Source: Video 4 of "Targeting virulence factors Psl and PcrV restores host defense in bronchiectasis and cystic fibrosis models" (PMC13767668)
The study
The authors put P. aeruginosa embedded in agarose beads into the lungs of mice to set up a persistent infection, film immune cells in the living lung by intravital microscopy, and test an antibody against two bacterial virulence factors.

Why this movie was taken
It is one of a series following alveolar macrophages at different times after bead infection in wild-type mice, with no antibody treatment described. Macrophages (blue) were labelled with the phagocytic dye PKH26, given into the airways 5 days before infection; P. aeruginosa beads are green. The anaesthetised, ventilated mouse was imaged through a chest window on a spinning-disk confocal microscope (10x objective; z-stacks 50 µm deep, 5 µm steps). Thin lines are example cell tracks, coloured by time (colour bar). Single panel. Recording runs from about 6 to 8.5 h after infection; the printed clock counts from 0 to about 2 h 35 min, roughly 1 min per frame. Scale bar 50 µm. The paper does not name other blue or faint green structures.

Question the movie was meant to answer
How are alveolar macrophages positioned around a bacterial bead at this stage, and do they move, and if so where?

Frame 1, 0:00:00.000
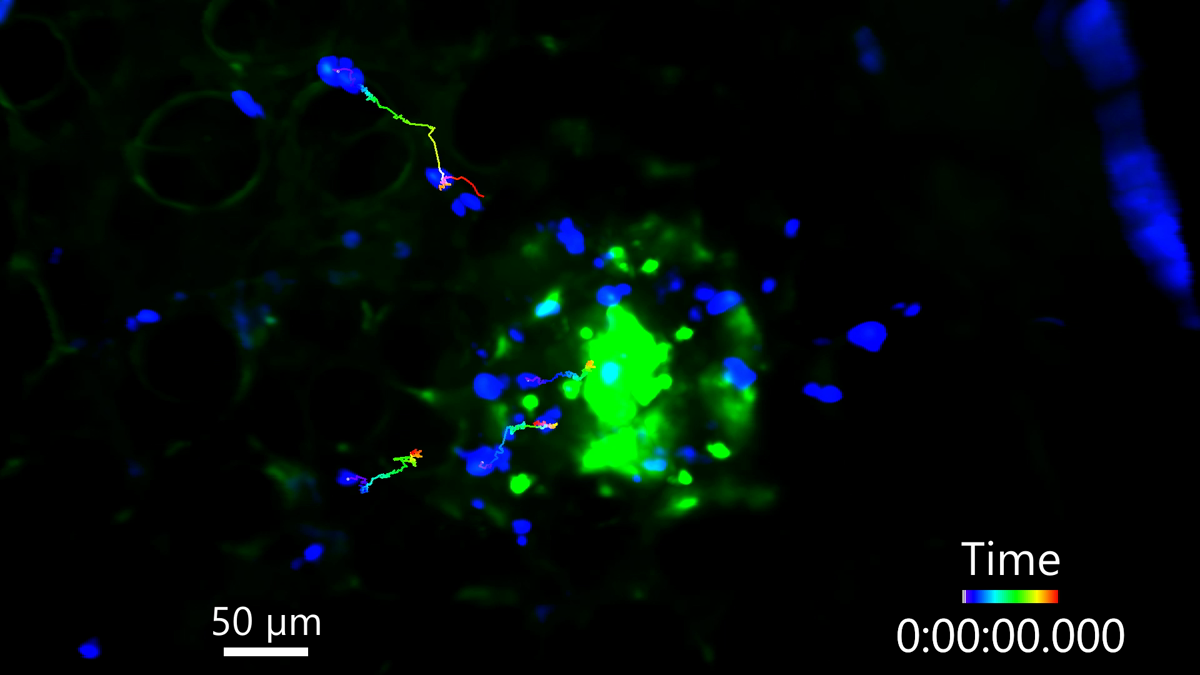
Alveolar macrophages are the resident phagocytes of the air spaces. They crawl over the alveolar epithelium, engulfing inhaled particles and microbes. Here they face P. aeruginosa in agarose, which probably shields the bacteria from engulfment and clearance by airflow and mucus, so the infection persists. PKH26 was given five days before infection, so it should mark mainly phagocytes already resident then; neutrophils recruited since would be largely unseen. The movie asks whether these macrophages hold position or migrate, and whether the bacteria orient them.

About 6 h after infection, the bacteria form a dense core roughly 100 µm long, with smaller clumps and diffuse signal around it, which could be microcolonies within the bead or bacteria outside it. Labelled macrophages are already concentrated in and around this zone, with others scattered farther away, suggesting earlier recruitment, though chance bead placement cannot be excluded. Where PKH26 and bacterial signals overlap, macrophages may have taken up bacteria or may lie above or below them in the 50 µm stack. Faint rings are probably alveolar walls; the large banded structure is too big to be a single macrophage and remains unidentified.

One frame cannot show motion, but the pre-drawn tracks run, early to late, broadly toward the bead, suggesting directed migration in these selected cells.

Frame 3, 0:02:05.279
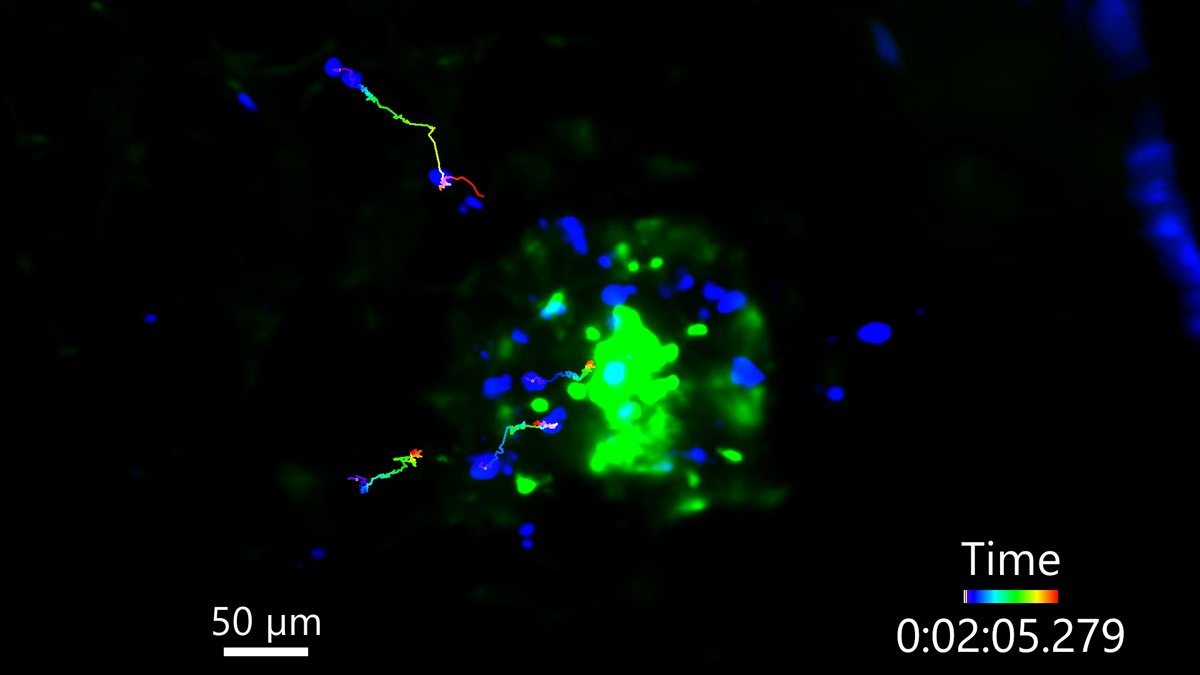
Alveolar macrophages mostly hold their positions over these two minutes, with no clear advance on the bacteria. Macrophages in and around the bead shift only about 3–5 µm, and the bacterial clumps beside them move the same way, so the tissue is probably moving and carrying both along. This fits slow crawling: the longest pre-drawn track implies an average under about 1 µm per minute, so any real migration would be hidden within this shift.

Macrophages farther out dim or vanish, including the one at the start of the lower outlying track, while the probable alveolar walls fade with them. Because unrelated structures dim together and the bead stays bright, parts of the lung have probably moved out of the imaged depth; death or departure of those cells need not be invoked. The bacterial core keeps its overall form, with no visible sign of clearance or spread.

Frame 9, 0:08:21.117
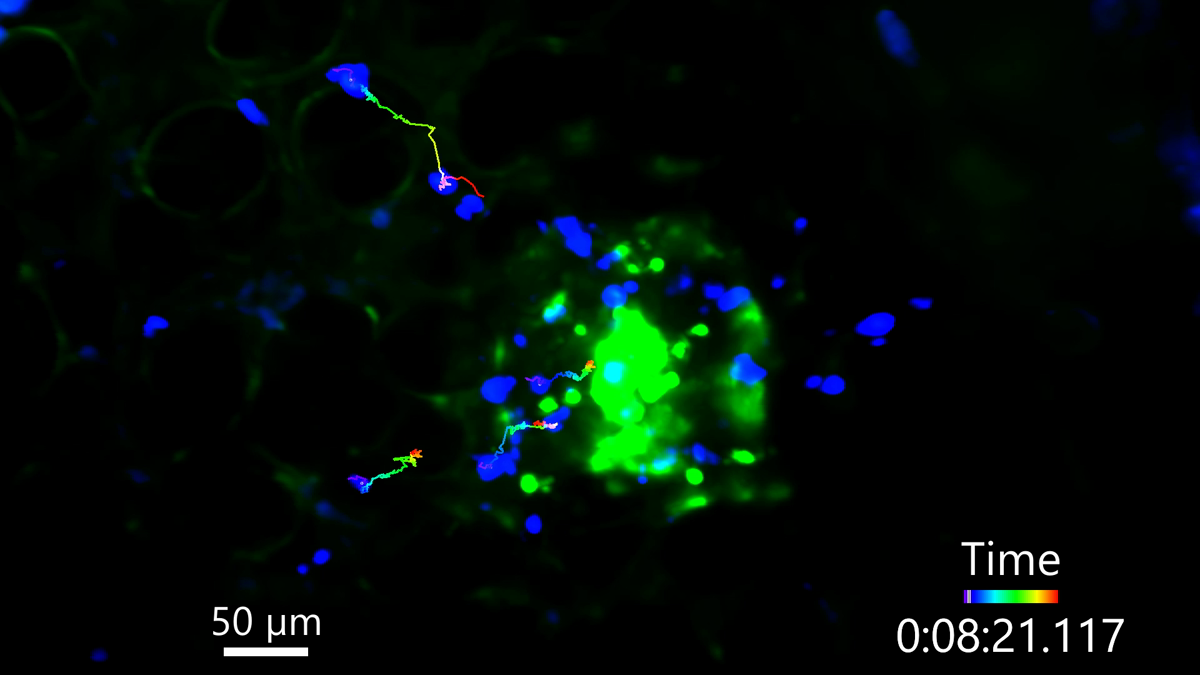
Alveolar macrophages still hold their posts around the bead, and over these six minutes none visibly closes on the bacteria. The two tracked cells beside the core shift by only about 3–6 µm. Nearby bacterial clumps shift by similar amounts, in differing directions, so slow crawling cannot be separated from tissue deformation and changing depth.

Outlying macrophages and the alveolar walls brighten together by the end, and the macrophage at the start of the lower outlying track is visible again. This supports the earlier reading that those cells had left the imaged depth rather than died or departed; their return is not new recruitment. The walls now outline open, rounded alveoli away from the bead, with macrophages along or near them.

The banded structure slides steadily outward by about 15 µm and fades, while the closest macrophages barely move. It is therefore probably not fixed to their tissue layer, and its identity remains unknown. The bacterial core persists without clear clearance or spread.

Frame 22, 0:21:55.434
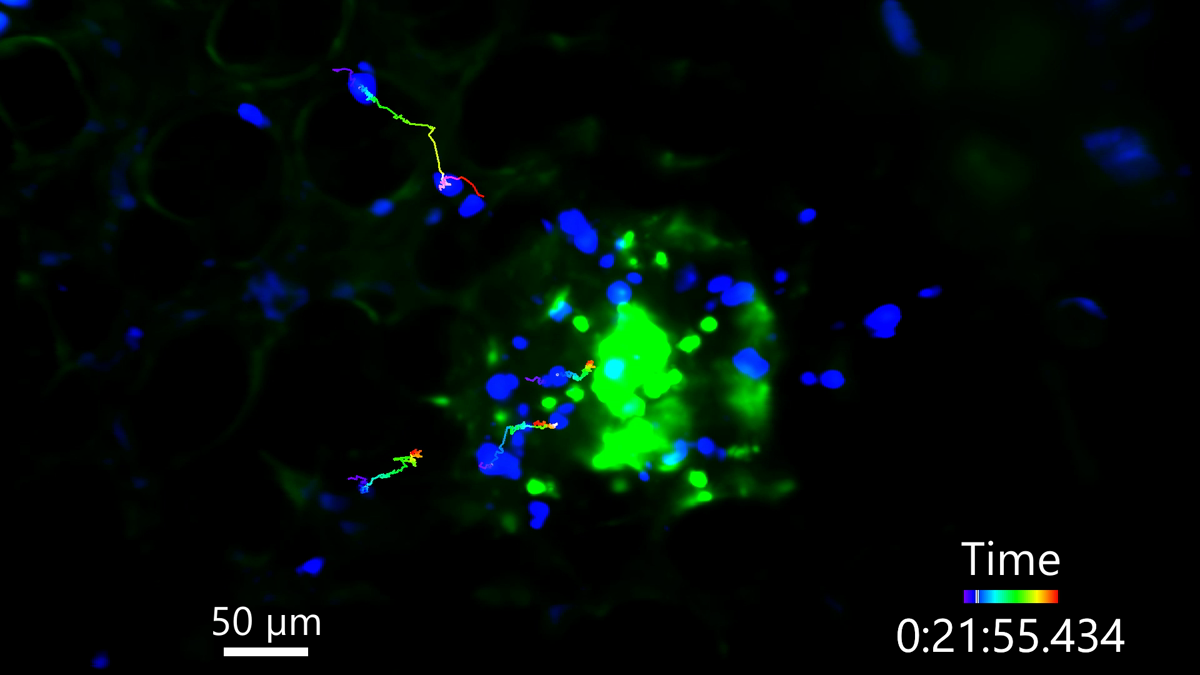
Some alveolar macrophages now crawl, slowly, while most hold their positions. The tracked macrophage nearest the core advances about 10 µm toward the bacteria, mostly in the second half of this interval, while bacterial clumps and an untracked macrophage beside it shift only about 1–3 µm. That is local migration, not tissue drift. The upper outlying tracked cell also moves roughly 10 µm along its path toward the bead and becomes more compact, while its neighbours move less. Below the bead, an untracked macrophage elongates, becomes two-lobed and shifts about 6–7 µm inward as the nearest clump moves slightly the other way.

Gradual, shape-changing movement fits actin-driven crawling, probably guided by bacterial products or inflammatory signals. But the other tracked cell beside the core barely moves, so any attraction is not producing a uniform advance.

What is probably the same banded structure returns inward, mostly after about 15 min, which suggests shifting tissue or depth rather than crawling. The bacterial core persists without visible clearance.

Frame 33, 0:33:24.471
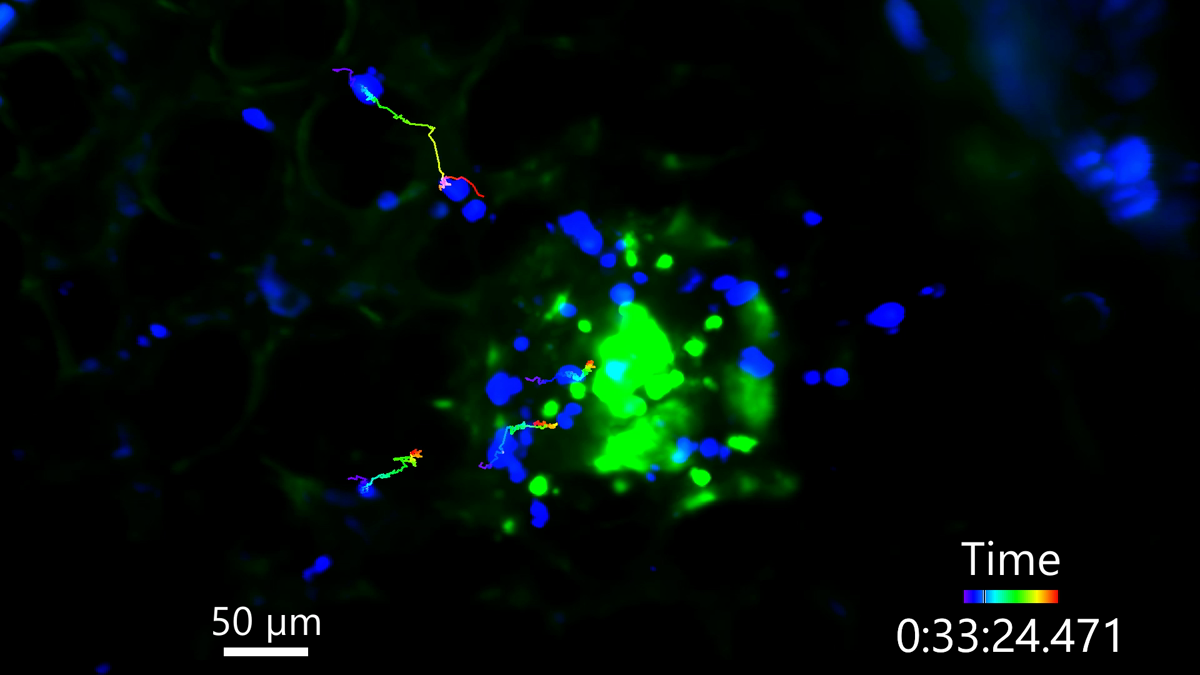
Two alveolar macrophages beside the core are now both crawling toward the bacteria. The tracked cell nearest the core advances another 7–8 µm, while an adjacent bacterial clump and an untracked macrophage behind it shift only about 1–3 µm. The second tracked cell, nearly stationary before, stretches along its path and moves roughly 7 µm, with a labelled lobe or neighbouring cell left behind it. Its late start suggests that macrophages respond individually rather than as a synchronized front. Local cues from bacteria or damaged tissue could guide them, but this movie does not identify the cue.

Most other macrophages hold position. The outlying tracked cells move only about 3 µm, much like their neighbours, so the upper cell has probably paused after its earlier advance.

The banded structure brightens and extends, and a broad haze joins it, mostly after about 27 min. Something this large appearing within minutes is more likely tissue shifting into the imaged depth than macrophage recruitment. The bacterial core shows no visible clearance.

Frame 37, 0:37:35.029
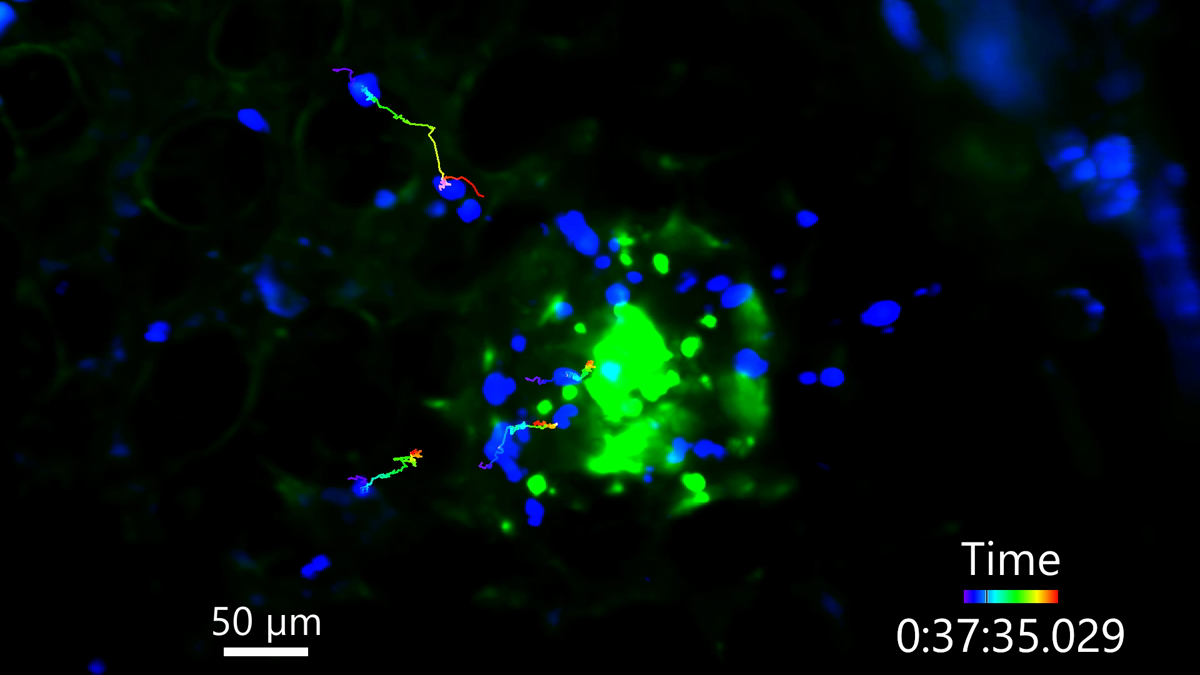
Alveolar macrophages pause over these four minutes. The two tracked cells beside the core move only about 2–3 µm, outward with the neighbouring bacterial clumps and the core itself, so tissue drift accounts for the shift and they gain no ground on the bacteria. Their earlier advances therefore look intermittent, as expected of crawling cells that stop and start, though four minutes is short for cells this slow.

One bacterial clump at the bead's outer edge, close to labelled macrophages, fades sharply within about a minute, and a few other small clumps dim. Engulfment is possible, but so abrupt a loss without visible uptake more likely reflects a change in imaged depth. The main core persists.

The banded structure shifts about 10 µm toward the bead and gains a segmented arm tens of micrometres long, while a thin PKH26-positive crescent along a probable alveolar wall brightens into a compact body. That crescent is perhaps a macrophage flattened on the wall. Simultaneous changes in both favour tissue moving into view over new recruitment.

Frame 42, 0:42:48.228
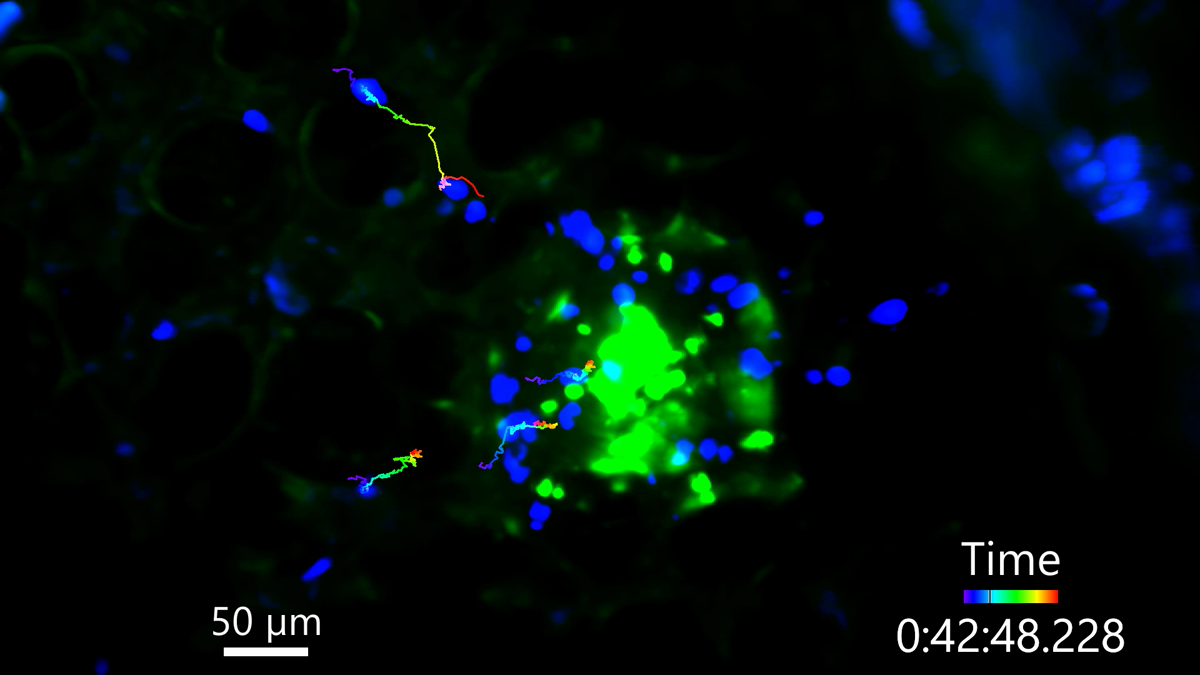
One alveolar macrophage resumes crawling while most of the others hold position. The second tracked cell beside the core gathers its label farther along its path and pulls clear of the labelled lobe behind it. It gains roughly 5 µm beyond the shared shift, and the widening gap suggests that the lobe is a neighbouring macrophage rather than its own trailing end. The tracked cell nearest the core shifts about 4–5 µm, but untracked macrophages around the bead and beyond it move almost as far the same way, so most of this is tissue drift. This fits individual stop-and-start migration.

The bacterial clump lost at the bead's outer edge returns brightly within about a minute, so its earlier fading was a change in imaged depth, not uptake. A clump on the other side of the bead now appears as two pieces beside a macrophage. Fragmentation or a tilted view are both possible, and no engulfment is visible. The core persists.

The segmented arm of the banded structure fades over minutes, again favouring tissue moving through the imaged depth.

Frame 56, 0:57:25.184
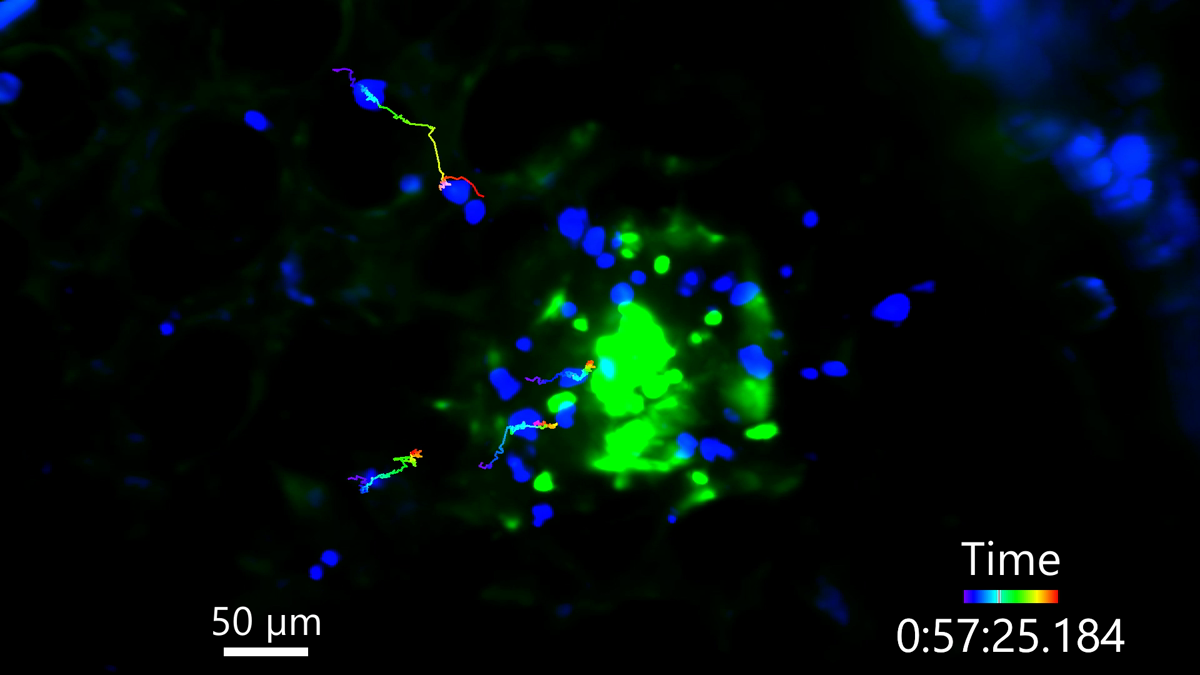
Alveolar macrophages still move individually, and the clearest mover this time is an untracked cell. Between the two outlying groups above the bead, a macrophage crawls by about 14 µm, roughly 1 µm per minute, while the paired macrophages ahead of it stay nearly put. It hugs the wall of one alveolus as it goes, and its path runs mostly alongside the bead and brings it only slightly closer. Not all motility here is directed at the bacteria; this cell could be patrolling that wall.

The lower outlying tracked macrophage leaves its resting place and moves about 7 µm along its path. The tracked cell nearest the core and the upper outlying cell stall. The second tracked cell compacts and gains perhaps 4 µm, too little to call a clear advance.

Two labelled bodies at the bead's upper edge separate. The elongated macrophage far below the bead resolves into two bodies within minutes, which could be neighbouring cells parting or turning into view; division is not established.

The banded structure now looks like a cluster of rounded PKH26-positive bodies, possibly grouped phagocytes or dye-labelled airway cells. Two clumps beside the tracked cells now appear as one, without visible uptake, and the bacterial core persists.

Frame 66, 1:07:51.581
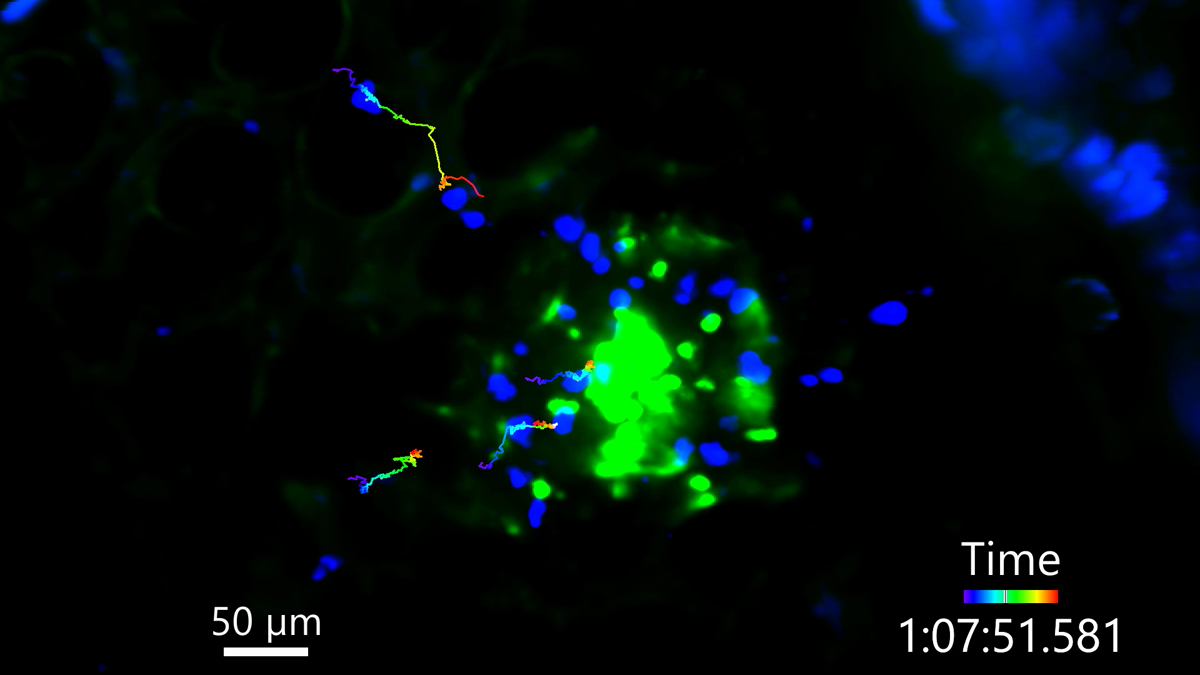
Most alveolar macrophages hold their positions around the bead, and crawling again shows up only in single cells. The lower outlying tracked macrophage dims but can still be followed, stretching along its path and gaining about 6–8 µm toward the bead. The untracked macrophage on the alveolar wall continues, closing on the paired cells ahead by about 6–7 µm, although much of that narrowing comes from the pair drifting with the tissue. The tracked cell nearest the core gains perhaps 4–5 µm on its neighbours and nearly closes the gap to a second labelled body that overlaps the core. The second tracked cell and the upper outlying cell move only with the tissue.

On the side of the core away from the tracked cells, a small bacterial clump becomes larger and shifts gradually about 9 µm toward the core, while the clump next to it moves only about 3 µm. Bacteria carried inside an unlabelled phagocyte, perhaps a neutrophil, could move like this, but deformation or refocusing of a microcolony remains possible. At the bead's upper edge, a small PKH26-positive body slides over a bacterial clump and partly back, so their overlap does not establish uptake.

Several outlying macrophages dim together in the last two minutes, again favouring changing depth over departure. The core persists.

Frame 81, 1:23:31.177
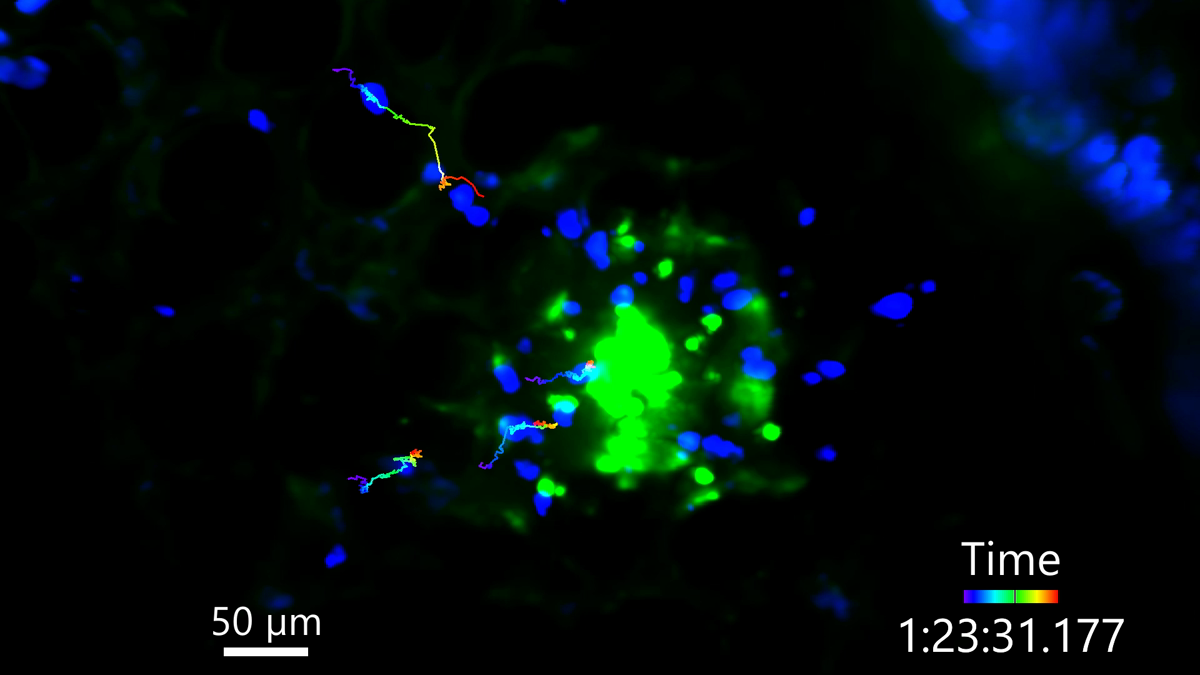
Single alveolar macrophages keep crawling inward while most hold their positions around the bacteria. The lower outlying tracked macrophage, dim but traceable, advances about 10 µm along its path, and the untracked macrophage on the alveolar wall moves on by about 8 µm. The tracked cell nearest the core shifts about 6 µm, but the macrophage behind it shifts almost as far, so little of this is certain crawling. It meets another labelled body, about the size of a macrophage, that overlaps the core: the two touch by about 1:11, and that body fades from about 1:20. It could be leaving the imaged depth, lying under the tracked cell or being engulfed; none of these is shown. The second tracked cell broadens toward the bacteria by perhaps 5 µm while the macrophage ahead stays put, consistent with a protrusion.

Many outlying macrophages brighten abruptly together at about 1:21, with faint wall-like structures, so tissue probably returned to the imaged depth; recruitment would not be so synchronous. At the bead's upper edge, a small labelled body crosses to the far side of a bacterial clump that stays in place, so overlap there was passage over or under it rather than proof of uptake.

The core's lower edge gradually becomes ragged and loses a side extension near two macrophages. Local bacterial loss is possible, but refocusing or deformation could explain it. Most of the core persists.

